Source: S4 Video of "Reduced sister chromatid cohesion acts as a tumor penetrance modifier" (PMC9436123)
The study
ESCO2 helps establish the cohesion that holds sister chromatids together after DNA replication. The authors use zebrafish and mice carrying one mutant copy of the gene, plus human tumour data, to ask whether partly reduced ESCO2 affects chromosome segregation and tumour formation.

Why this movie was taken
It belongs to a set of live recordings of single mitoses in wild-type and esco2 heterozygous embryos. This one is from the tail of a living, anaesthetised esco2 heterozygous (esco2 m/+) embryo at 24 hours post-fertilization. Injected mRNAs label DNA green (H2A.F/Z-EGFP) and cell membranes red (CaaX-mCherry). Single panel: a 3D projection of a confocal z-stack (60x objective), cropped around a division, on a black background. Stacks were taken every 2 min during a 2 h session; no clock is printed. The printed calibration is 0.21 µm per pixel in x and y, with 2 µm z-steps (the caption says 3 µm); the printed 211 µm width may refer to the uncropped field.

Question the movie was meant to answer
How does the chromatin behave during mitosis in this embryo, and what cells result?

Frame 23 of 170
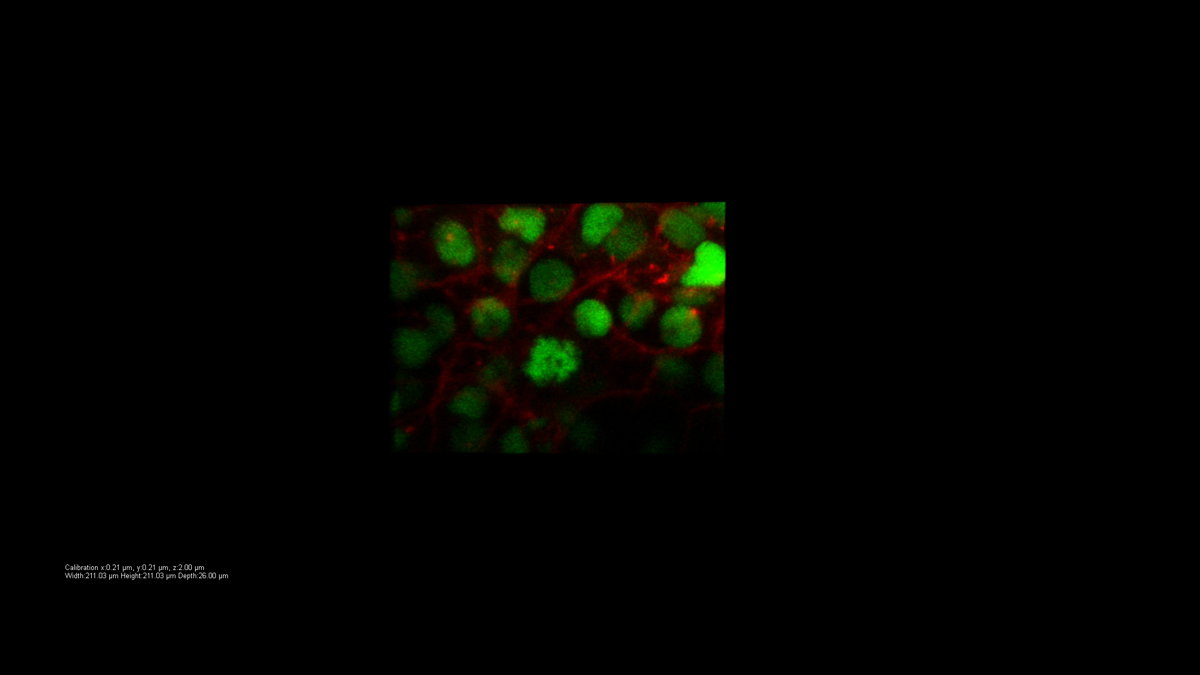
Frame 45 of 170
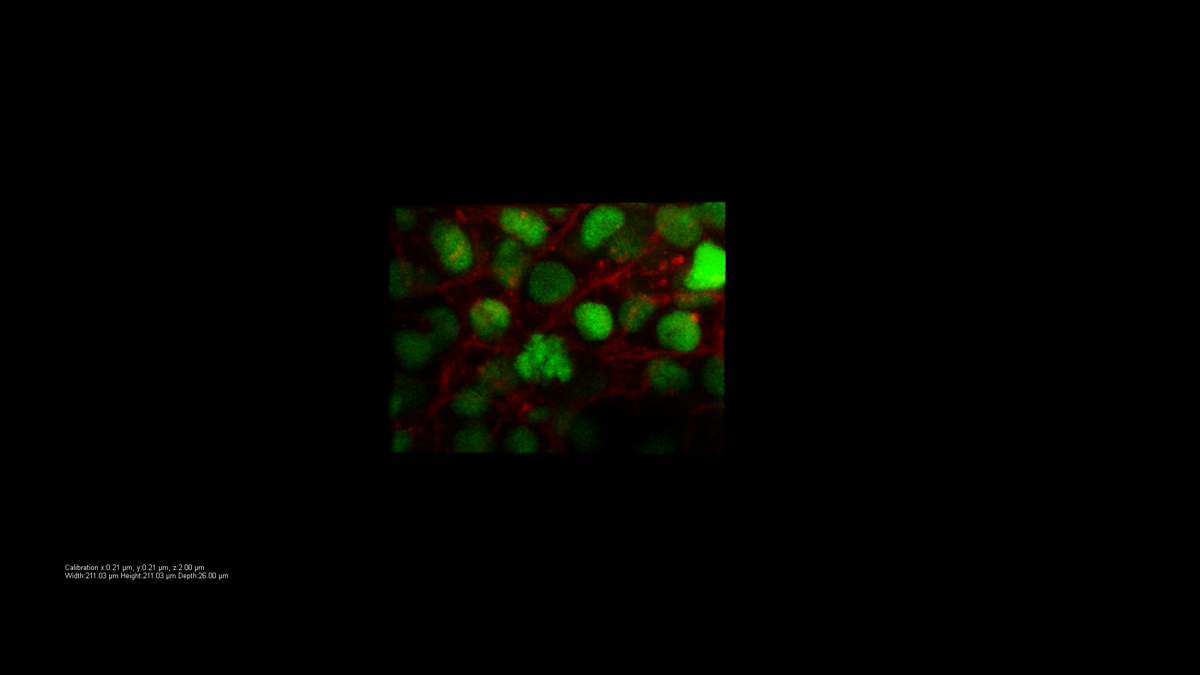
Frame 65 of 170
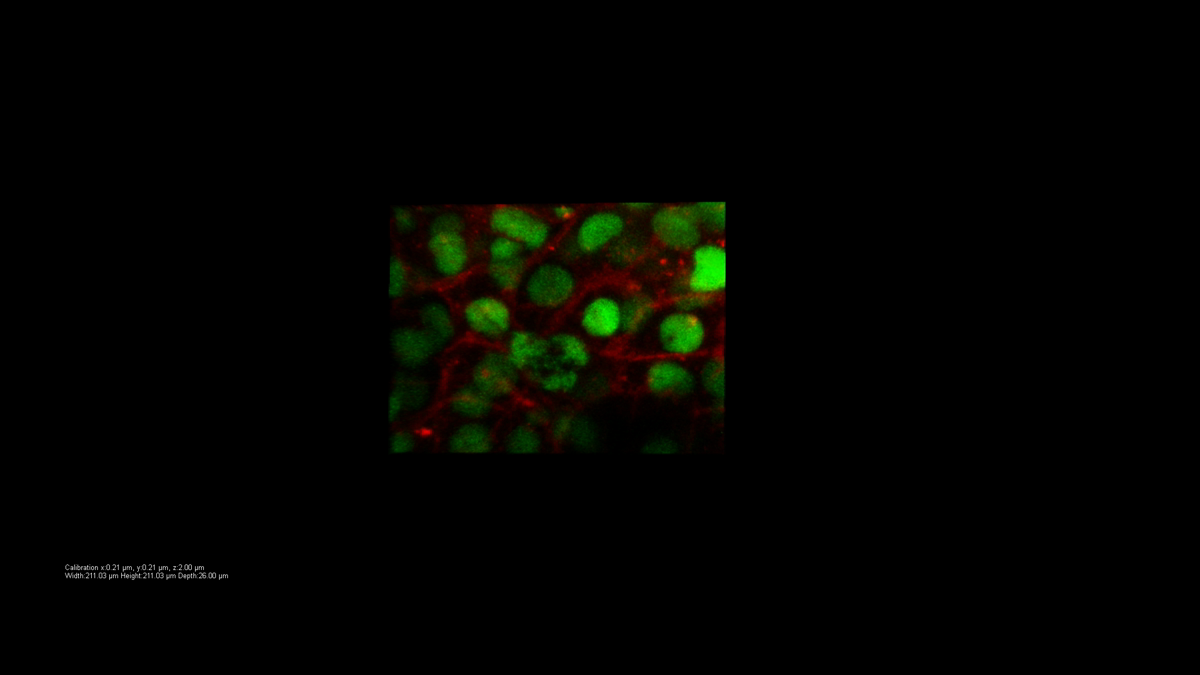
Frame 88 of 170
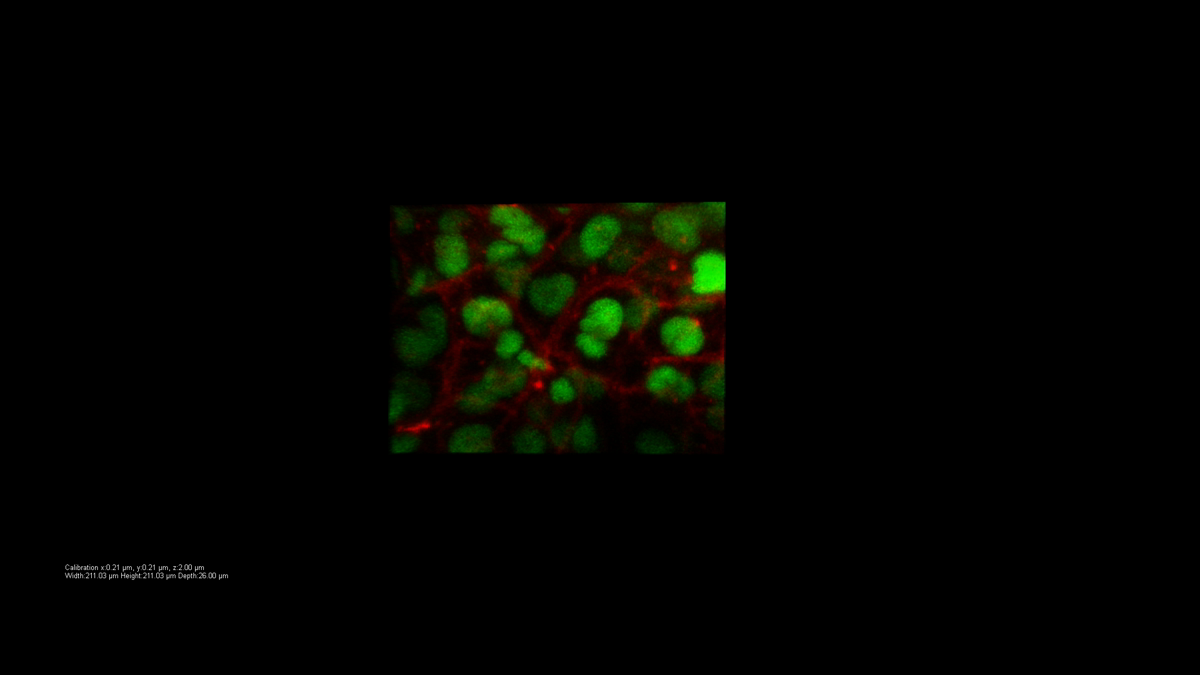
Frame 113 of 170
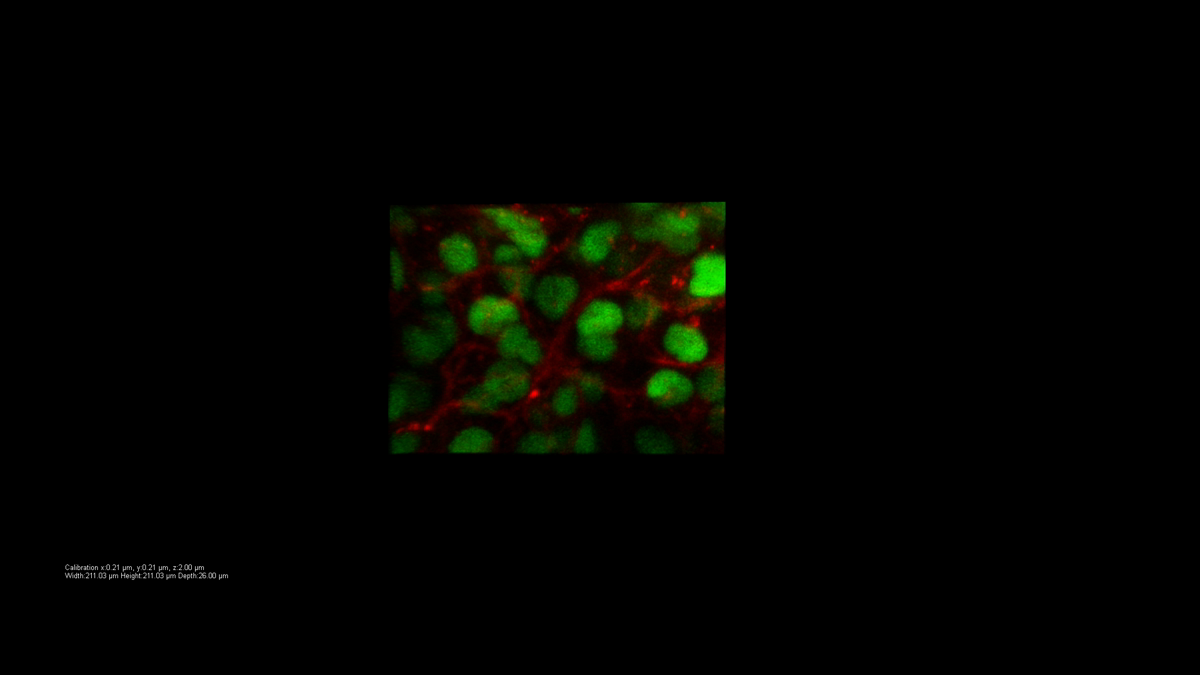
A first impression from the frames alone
Chromosomes form a three-armed star and split three ways almost at once. Frames: the clefted mass opens into a star, and by frame 65 it has parted into three sets around a hollow centre, with clumpy chromatin between them. Knowledge: three plates meeting at a centre give this geometry on a multipolar spindle. Inference: the sets moved apart together, so one anaphase trigger probably acted across the whole spindle, and the main fault is the number of poles. Gradual cohesion failure would be expected to release chromatids piecemeal. The defect therefore need not be direct cohesion loss in this mitosis.

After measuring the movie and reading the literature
Three-way division seen, but one chromosome group lags
In one filmed zebrafish cell the chromosomes form a Y and are pulled three ways within about two minutes while a fourth clump is left behind; the paper already shows this cell as a multipolar division.

Spindle poles, centrosomes and sister pairing were not imaged, and stacks are 2 min apart, so the tests that would settle pole number or cohesion cannot be run here. Everything below rests on one cell.

The geometry is real. The movie's 170 frames contain 39 different stacks, so the event spans five. The condensed mass becomes a Y by f53-63 (solidity 0.92 down to 0.77), and by f65 it has parted into three sets around a dim centre. The sets reach 70-73% of their next-stack spacing at f65, or up to about 84% if the left set is taken with the mass it still contained. Four two-way divisions give 53-77%, so the pace is close to ordinary. A hollow centre with strands also occurs in wild-type mid-anaphase.

The claim leaves out a fourth mass. At f70 it holds about 18% of the projected signal, beside shares of 31, 32 and 19%. It sits almost on the line between two poles (3.2 px off), stalls, is stretched at the new membrane junction and ends as a second lobe in the left daughter. A small piece, 3-6% of the main mass, was already detached one or two stacks before the split. Both count against a clean three-way release.

Three poles remain the best reading; four, with one in depth, is the main rival. The step from 'all at once' to 'one trigger, so not cohesion' does not hold. The sampling hides short delays, bridged and lagging divisions in the same paper also part in one step, and in human multipolar cells centromere probes showed sister separation was often unsynchronised. The movie neither implicates nor clears cohesion. The lack of a long delay argues against cohesion worn out by prolonged metaphase (inference).

The mother nucleus was deeply lobed before mitosis. A binucleate or tetraploid mother could explain an extra pole, as in cultured cells, but nuclear size did not settle it.

The source paper already reports the event. Its caption describes the Y, the three cells and the binucleate one, and its text suggests faulty centrosome duplication. Fig 4A shows this very cell, stalled mass included, and Fig 4C puts both multipolar divisions in one embryo. Two of 132 against none of 73, from one of ten embryos, is thin evidence for a genotype effect (inference). None of five other movies shows a three-way split.

Left as new are measurements on one cell: the size and position of the fourth mass. That is a lead on failed disjunction along one arm, not a finding.

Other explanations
The rivals overlap, so the figures need not sum to one.
1. Four poles, the fourth along the optical axis, mass I being its set, with cytokinesis failing between two poles (about 25%). For: four masses, two ending in one cell; a published tetrapolar metaphase ended as three nuclei. Against: I lies almost on the L-B line, 19.7 px from the centroid of the other three, and is pulled into the cleavage junction like a laggard. Depth cannot be read from a projection.
2. A binucleate or tetraploid mother brought extra centrosomes (about 30%; compatible with the best reading). For: at f1-15 the nucleus has 2-3 lobes with a deep cleft, no membrane seen between them, and they condense together. Against or neutral: projected area over neighbour median is 2.0 if the a check outline (2302 px) is used, but 1.7 by the automatic outline of a check, versus 1.5, 1.5 and 1.6 for mothers in S1, S2, S5 and 2.4 for one S6 mother (a second S6 value, 4.2, is a merged outline). Size does not separate the cases. Prophase indentation or overlap would look alike.
3. Early cohesion loss split a pole or destabilised the plates (about 15%). For: genotype, the small detached piece, published links of separase and cohesin to centriole disengagement. Against: no long delay, no broad scatter.
4. Two overlapping bipolar divisions (under 5%). Against: one continuous Y mass, no membrane across it before anaphase.

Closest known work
Nearest: PMC9436123 itself (opened): same cell, same Y, same three-way outcome, same centrosome suggestion. Left over as new: only measurements on this 1 cell (spacing, share and position of the fourth mass).
PMC2289843 (opened): multipolar mitoses in human tumour and transformed lines, tripolar and tetrapolar, near-random segregation, non-disjunction, unsynchronised sister separation (WiT49 59%, HEK293 55% of multipolar cells). Differs: cell lines, no cohesion mutation. Its probe data go against inferring synchrony from gross movement.
PMC3208627 (opened): binucleate tetraploid cells dividing bipolar or multipolar, including tripolar with two centrosomes at one pole. Differs: drug-induced, culture.
PMC4527282 (opened): zebrafish esco2 m/m with chromosome scattering, long delay, bridges, micronuclei; the passages returned did not describe multipolar or tripolar divisions. Differs: full mutant.
PMC5474744 (opened): mitotic delay, separase, centriole disengagement. PMC3149067 (opened): uncoordinated cohesion loss after long metaphase; three or four masses in some cells after monastrol washout. Both involve delays not seen here.
PMC5355243 (abstract only): non-disjunction and multipolar division of binucleate cells after asbestos.

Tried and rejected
First crops missed the panel because sheet and file coordinates differ (found). First watershed failed on an empty seed; fixed in a check. Nuclear size as a ploidy test: ratios overlap between movies and some automatic outlines are poor (main mother and S6), so no ploidy conclusion. Depth of the fourth mass by comparing Fig 4A with the movie: the views look too alike by eye. The red spot near the cleft at f5-23 may be Golgi or a membrane fold and cannot be called a centrosome. Area tracking of mass I after f78 failed because it merges with a neighbour. The three-pair synchrony figure is weaker than first computed, since L at f65 includes I.

